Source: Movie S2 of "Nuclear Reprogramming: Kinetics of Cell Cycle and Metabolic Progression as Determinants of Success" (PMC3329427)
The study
The authors make mouse embryos by somatic cell nuclear transfer (NT, cloned from cumulus cells) or by intracytoplasmic sperm injection (ICSI, the fertilized controls), film them live in culture, and time the cell divisions of each embryo.

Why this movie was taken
It shows representative ICSI control embryos; a matching movie shows NT embryos. One field holds nine embryos in α-MEM at 37°C. Until 45:48 hours post activation (hpa) the images are bright field, taken through a 580/10 nm filter to limit light damage. After that they are spinning disk confocal fluorescence (488 nm, stacks with sections 5 µm apart) of histone H2b-GFP, which marks chromatin in green. Five of the nine embryos carry the H2b-GFP allele, so not all should show the nuclear label. One frame is taken every 20 min. The clock at top left gives hpa as hours:minutes, from 10:28 to 96:32. 20× objective; no scale bar.

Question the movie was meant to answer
When does each cell of a fertilized embryo divide, do the divisions look normal, and how far does each embryo develop under these imaging conditions?

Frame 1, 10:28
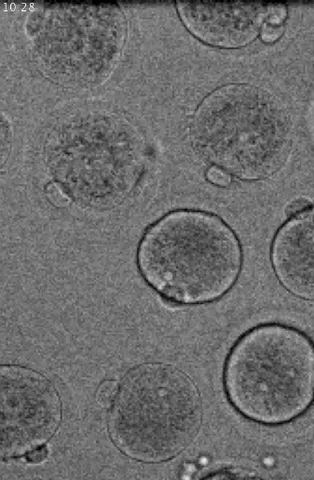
These are mouse zygotes made by injecting a sperm head into the egg, and about ten and a half hours after activation they are still single cells. Each complete embryo in view is one large, rounded cell with granular cytoplasm and no cleavage furrow. Several carry a small cell pressed against their surface, most likely a polar body, where the egg discarded surplus maternal chromosomes during meiosis. The zona pellucida, the glycoprotein coat that holds the later blastomeres together, shows at most as a faint halo.

At this age, mouse zygotes normally have separate maternal and paternal pronuclei replicating their DNA. One zygote near the edge has rounded internal outlines that could be pronuclei, but at this focus I cannot identify them securely or tell the cell cycle phase.

The egg's stored mRNA and proteins drive the first division, and in mouse the major activation of the embryo's own genome comes at the two-cell stage. Cleavage then partitions the cytoplasm without growth, until the cells compact and form a blastocyst. The movie will time those divisions as the fertilized baseline for clones. Chromatin is not reported yet: H2b-GFP is imaged only after 45:48, and only five embryos carry it.

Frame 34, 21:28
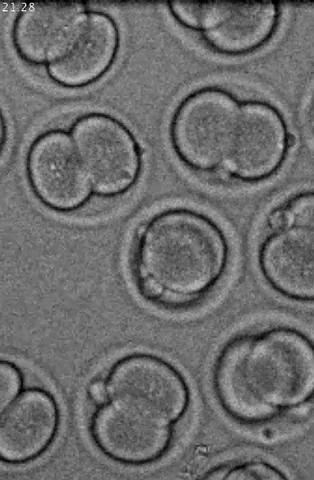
The zygotes have finished their first mitosis and become two-cell embryos, in a fairly synchronous wave. The first clear pair is present by 14:08, most others have cleaved by 15:48, and the two last round zygotes, the central one and the one below and to its right, divide between 15:48 and 17:48. Each division presumably used an actomyosin ring to split the egg's cytoplasm into two similar blastomeres, without evident growth. The central embryo is also two-celled: its blastomeres overlap along the viewing axis, so it only looks like one cell inside another.

No further cleavage follows up to 21:28. Instead, several sister pairs that were separated by deep clefts settle into broader contact, probably as cortical tension relaxes after cytokinesis and adhesion takes hold. A pause is expected: the mouse two-cell stage typically lasts most of a day, with a long G2 and major genome activation. Bright field cannot show either, or whether chromosomes segregated correctly.

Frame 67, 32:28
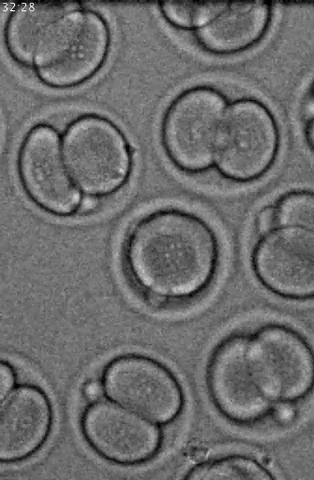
The embryos are holding at the two-cell stage: no blastomere that can be followed divides again in these eleven hours, about 15 to 18 hours after the first cleavage. This is the long interphase expected in mouse, when other work shows a short S phase, an extended G2 and the switch from maternal transcripts to the embryo's own genome.

Small rounded spots become clearer deep in some blastomeres, notably those of the upper embryos. They may be nucleolar precursor bodies inside interphase nuclei, but focus and image processing could also bring them out, so they do not show transcription.

The sister cells keep adjusting to each other. In the lower embryo, both become oval along a straight, distinct interface; in the upper right pair, the contact first broadens and the cleft later deepens again. Slow changes in cortical tension and adhesion, or slight rotation, could explain this. The central pair now overlaps almost completely, hiding its lower cell.

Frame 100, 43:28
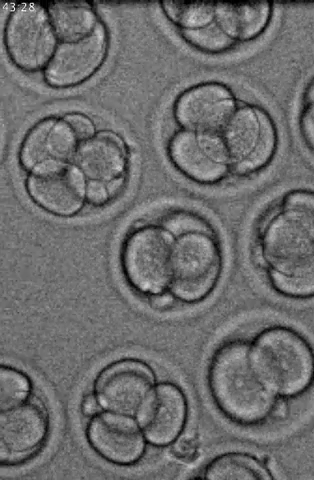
The embryos leave the long two-cell interphase and enter second cleavage, now much less synchronously from one embryo to the next. The left embryo leads: a second, overlapping outline beneath one blastomere at 33:28 suggests that it has divided along the viewing axis, and its sister divides at 34:28. In the upper right embryo, one blastomere divides at 34:28 and its sister by 35:08, so both leaders probably have four cells by then. The lower embryo is slower between sisters: it has three cells at 36:48 and four by 39:48. Such three-cell steps are normal, because each blastomere times its own mitosis, probably through small differences in the length of G2. In the central embryo, a wider outline appears beneath the upper cell at 36:28 and the upper cell itself splits at 38:28, giving at least three and probably four cells and supporting the earlier reading of two overlapping blastomeres.

Embryos differ too. The upper left one shows three cells only at 43:28, and the lower right pair has not divided, so it is slow or arrested. The left embryo meanwhile gains several smaller profiles between 41:48 and 43:28, about ten hours after its second cleavage began, probably the start of third cleavage, though fragmentation is possible. Dividing past two cells normally requires the embryo's own transcription, so most have probably activated their genomes.

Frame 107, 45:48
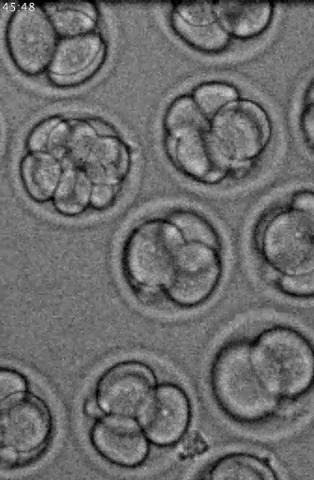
The two most advanced embryos are passing through third cleavage, about ten hours after their second cleavages began. In the left embryo, the large lower blastomere divides by 44:28, and by 45:48 roughly eight similar small cells ring the centre. This orderly, cell-by-cell division makes cleavage a better reading than the fragmentation I left open. In the upper right embryo, one left-hand blastomere is dividing at 44:28 and its neighbour at 45:08. The two overlapping cells on the right remain large, giving about six cells. The near-synchronous pair are probably sisters that inherited similar cell cycle timing from the parent that divided first, at 34:28.

The daughters stay rounded with clear clefts, so neither embryo has compacted; in mouse, E-cadherin-based flattening normally follows at the eight-cell stage.

The lower embryo holds at four cells, presumably in interphase, and the central one shows no clear division. The upper left embryo gains a second outline within its lower right cell by 43:48, so it has probably just finished second cleavage as four overlapping blastomeres. The lower right pair remains two-celled, increasingly suggesting arrest. Bright field cannot show whether chromosomes segregated evenly.

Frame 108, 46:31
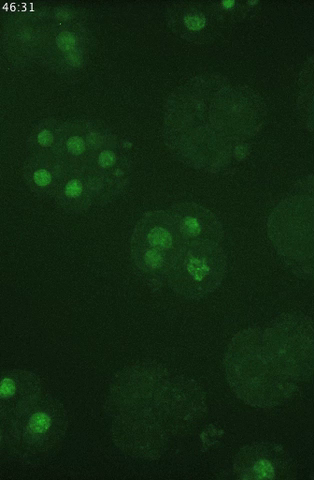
The third cleavage is now reaching the central embryo. H2b-GFP shows one of its four chromatin masses as ragged, thread-like clumps without a smooth nuclear outline, so this blastomere is probably in prophase or prometaphase. The others remain rounded, so its cells enter mitosis separately. The two adjacent left-hand nuclei fit overlapping blastomeres, though a binucleate cell is not excluded.

In the left embryo, five smooth, evenly labelled nuclei plus fainter ones, probably deeper, indicate interphase after division. Nuclei in these small cells strengthen the case for cleavage over fragmentation, but do not prove that every chromosome segregated correctly.

Six embryos, counting those cut by the edge, show nuclear label. The upper right, lower and lower right embryos have only diffuse background, as expected if they lack the allele, so their divisions are hard to follow now. If the allele came through the sperm, the labelled nuclei would also show embryonic transcription.

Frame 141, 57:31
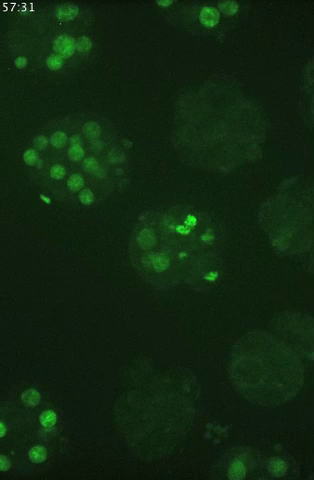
Cleavage is moving the embryos from about eight cells toward sixteen, still cell by cell. In the left embryo, H2b-GFP shows the first condensed chromosomes at 51:31, several more by 52:11, another cell in prometaphase at 53:31, and about a dozen smaller interphase nuclei at 57:31. A late cell has a metaphase plate at 56:51; the compact bar at the outer edge at 57:31 is probably one of its daughter chromosome sets. The embryo completes most of its fourth cleavage within about six hours.

The central embryo finishes third cleavage by 49:31. Its two adjacent left-hand nuclei divide about an hour and a half apart, which fits separate cells better than one binucleate cell. All four divisions yield two masses, giving eight nuclei, four shallow or bright and the others dimmer. One nucleus stays more than twice as bright as its neighbours, but it has a dim sister beside it from 48:31 and is no larger than its neighbours, so depth explains the brightness better than doubled DNA. At 57:31 this cell is probably in anaphase, its sister's chromosomes are condensed, and another cell has separated its chromosomes.

Other labelled embryos divide cleanly too: in the one cut by the bottom edge, a metaphase plate at 50:31 has become two well-separated sets at 50:51. The upper left embryo divides only after 55:31, so it lags by a full cycle. The unlabelled lower right pair remains two-celled, strengthening the case for arrest.

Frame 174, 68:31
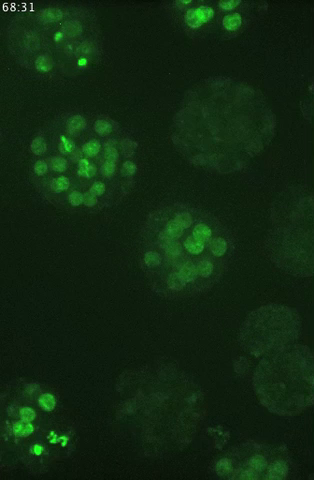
The embryos keep cleaving on individual schedules. The left one enters its fifth round: H2b-GFP shows several compact mitotic figures by 61:11, nearly ten hours after its fourth round began, then two neighbouring cells in prometaphase at 66:51 whose chromosomes have separated by 67:11. By 68:31 about twenty nuclei are visible, smaller than before, with two cells still condensed. It is therefore between sixteen and thirty-two cells, with no cavity evident.

The central embryo completes most of its fourth cleavage, with cells in prometaphase at 59:31 and 59:51 and separated daughter chromatin by 60:11, then rests in interphase with about a dozen visible nuclei. The unusually bright nucleus has divided into two adjacent nuclei that stay bright but are about as large as their unobscured neighbours, which again favours depth over doubled DNA.

The lower left embryo behaves differently. Several of its cells enter mitosis from 64:51 but stay with scattered, unaligned chromosomes: one for about two hours before drifting out of view, another from 66:11 and still unaligned at 68:31. Elsewhere in this field prometaphase usually gives way to separation within one to three frames. The delay suggests that these cells struggle to attach or align their chromosomes, perhaps holding the spindle checkpoint on; spindles and kinetochores are not visible. In other work, control two-cell mouse embryos took about an hour from nuclear envelope breakdown to anaphase, and the checkpoint tolerated some alignment errors at later stages (PMC10965688).

The upper left embryo has new mitoses at 68:31. The lower right pair remains two-celled.

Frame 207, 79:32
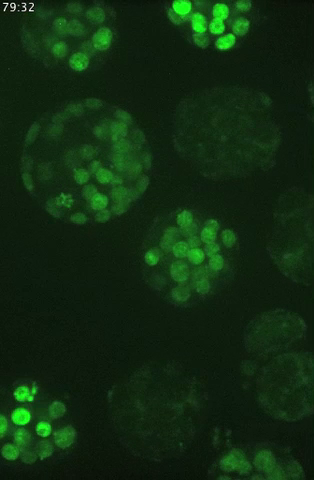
The left embryo is becoming a blastocyst: an outer epithelium, presumably trophectoderm, is enclosing a fluid cavity. From about 74:11 a nucleus-poor space opens on one side. By 79:32 the embryo is about a quarter wider than at 68:31, with flattened H2b-GFP nuclei lining the cavity's edge and others crowded opposite, probably the inner cell mass plus overlying trophectoderm. In other work, trophectoderm ion pumping draws in water while tight junctions retain it, and pressure stretches the wall. Divisions continue meanwhile, with a prometaphase cell still present at 79:32.

The central embryo starts its fifth round at 69:31. The two bright nuclei enter mitosis separately, at 69:31 and 70:11, and each separates its chromosomes within about an hour, as ordinary cells would. The embryo then reaches close to twenty nuclei, without a clear cavity.

In the lower left embryo, the delayed cell finally lines up its chromosomes at 69:31 and separates them by 70:11, about four hours after it condensed. Small chromatin spots lie between the two daughter nuclei, so this division probably left lagging or bridging chromosomes. At 79:32 a deeper nucleus there, smooth twenty minutes earlier, breaks into small condensed pieces behind an intact bright one; it is most likely entering mitosis, though nuclear death is possible.

The upper left embryo finishes its mitoses by about 72:11. The lower right pair remains two-celled.

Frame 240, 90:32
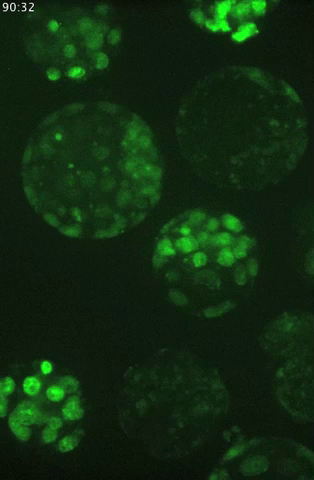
Fluid pumping and wall tension now dominate the advanced embryos. The left blastocyst swells until 83:12, then collapses abruptly: it loses almost a quarter of its diameter in one twenty-minute step and nearly 30% by 83:52, about two-thirds of its volume if spherical, with its nuclei crowded together. Refilling starts at once and takes hours, regaining about 96% of the lost embryo's peak diameter by 90:32. Such fast loss and slow recovery suggest that the trophectoderm seal opened briefly, then closed while ion pumping continued. A cell in the wall is in prometaphase at 82:52, just before the collapse, so a rounding cell may have weakened the seal. But similar figures near the wall from 80:52 accompany continued swelling, so mitosis alone does not empty the cavity. Small, bright chromatin spots, conspicuous from 86:32, are probably pyknotic fragments of dying cells.

The central embryo separates chromosomes in one cell at 83:12, shows another prometaphase at 85:32, and opens a clear cavity between 87:12 and 88:52 as it widens, with flattened nuclei around it and a crowded, probable inner cell mass opposite. The upper right embryo and the one cut by the bottom edge are also thin-walled blastocysts.

The upper left embryo keeps dividing without a clear cavity. The lower left one also lacks one. One of its cells stays in prometaphase from 86:32 to at least 87:32, and its nuclei differ in size and brightness; overlap and depth could contribute, but earlier mitotic delay makes missegregation plausible. The lower right pair remains arrested.

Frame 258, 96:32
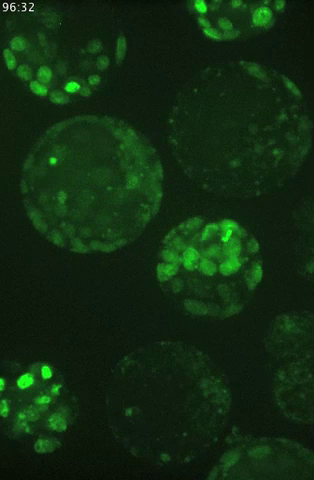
Cavity formation now reaches the slower embryos. The upper left embryo swells and its H2b-GFP nuclei spread to the rim around a nucleus-poor space, so it is becoming a blastocyst while still dividing, with a metaphase plate at 94:32. The unlabelled lower embryo also widens into a thin-walled blastocyst.

Mitosis and fluid leakage may be linked in the walls. The left blastocyst has metaphase plates at its edge at 92:32, shrinks by just under a tenth in diameter between 92:52 and 93:12, then slowly refills. The central embryo has a plate over its cavity at 94:32, has shrunk by a similar fraction by 95:12, shows probable daughter chromatin at 95:32, and regains most of the loss by 96:32. Rounding cells may briefly loosen the epithelial seal. However, a mitotic figure over the central cavity at 91:12 brings no visible shrinkage, so division is at most one contributor.

The lower left embryo forms no clear cavity. Several nuclei become bright, irregular clumps by 96:32, meaning mitosis or death; one compact mass, unchanged for six hours, is probably pyknotic. The lower right pair ends arrested at two cells, though most of its companions became blastocysts under the same imaging.

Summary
Fertilized mouse embryos first divide using the egg's stores, then depend on their own genome as they cleave without growth and build an epithelium that pumps fluid. Here, the followed zygotes complete first cleavage by 17:48, mostly in near synchrony. They then hold at two cells, when other work places major genome activation. From about 33:28, second cleavage proceeds cell by cell, with transient three-cell stages, and the embryos drift apart. The two leaders reach third cleavage around 43:28 to 45:48. H2b-GFP then shows chromosomes condensing, aligning and separating, with smaller nuclei as the cells become smaller. The left embryo has about a dozen nuclei by 57:31, about twenty by 68:31, and a cavity opening from about 74:11. The central embryo cavitates by 88:52 and the upper left one by 96:32. Flattened nuclei in the walls fit trophectoderm; crowded nuclei opposite are probably mainly inner cell mass. The lower left embryo, which has prolonged mitoses, forms no clear cavity, and the lower right pair never passes two cells.

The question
The movie answers this partly. First cleavage is timed well (14:08 to 17:48), and second cleavage fairly well (33:28 to about 43:48), although overlap hides cells. Labelled embryos allow many later mitoses to be timed, but crowded nuclei prevent a complete lineage here, and unlabelled embryos cannot be timed cell by cell. Many divisions look orderly: the central embryo's third cleavage gives eight nuclei from four, and a metaphase plate in the bottom embryo at 50:31 has separated by 50:51. The lower left embryo is the exception, with cells held in prometaphase for two hours or more and small chromatin spots between daughters at 70:11. Development is clearer: most followed embryos become blastocysts by 96:32, showing that the imaging permits this stage. Without unimaged controls, it does not exclude light damage in the failures.

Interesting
First, mitotic delay and failure to cavitate coincide in the lower left embryo. One cell spends about four hours in mitosis, from 66:11 to 70:11, when most in this field take one hour or less. Poor chromosome attachment could cause both the delay and later loss of cells. Confidence is good in the delay, moderate in missegregation and low in its effect, since this is one embryo cut by the edge; kinetochore and spindle labels, then single-cell DNA sequencing, could test it.

Second, blastocysts shrink and refill. The left one loses nearly 30% of its diameter between 83:12 and 83:52 and needs hours to refill; losses of under a tenth follow at 93:12 there and by 95:12 in the central embryo. Mitoses in the walls accompany these losses, but also occur without them. Leakage is likely, but mitosis as its cause is only suggestive. Frequent imaging of tight junctions, a fluorescent tracer and mitotic arrest could test it.

Third, tempo seems to persist: the left embryo begins second cleavage early and cavitates first among the labelled ones, while the upper left lags in both. Egg quality or the timing of genome activation could set this pace. Confidence is moderate in the pattern here and low in its cause; many embryos with a transcription reporter would test it.

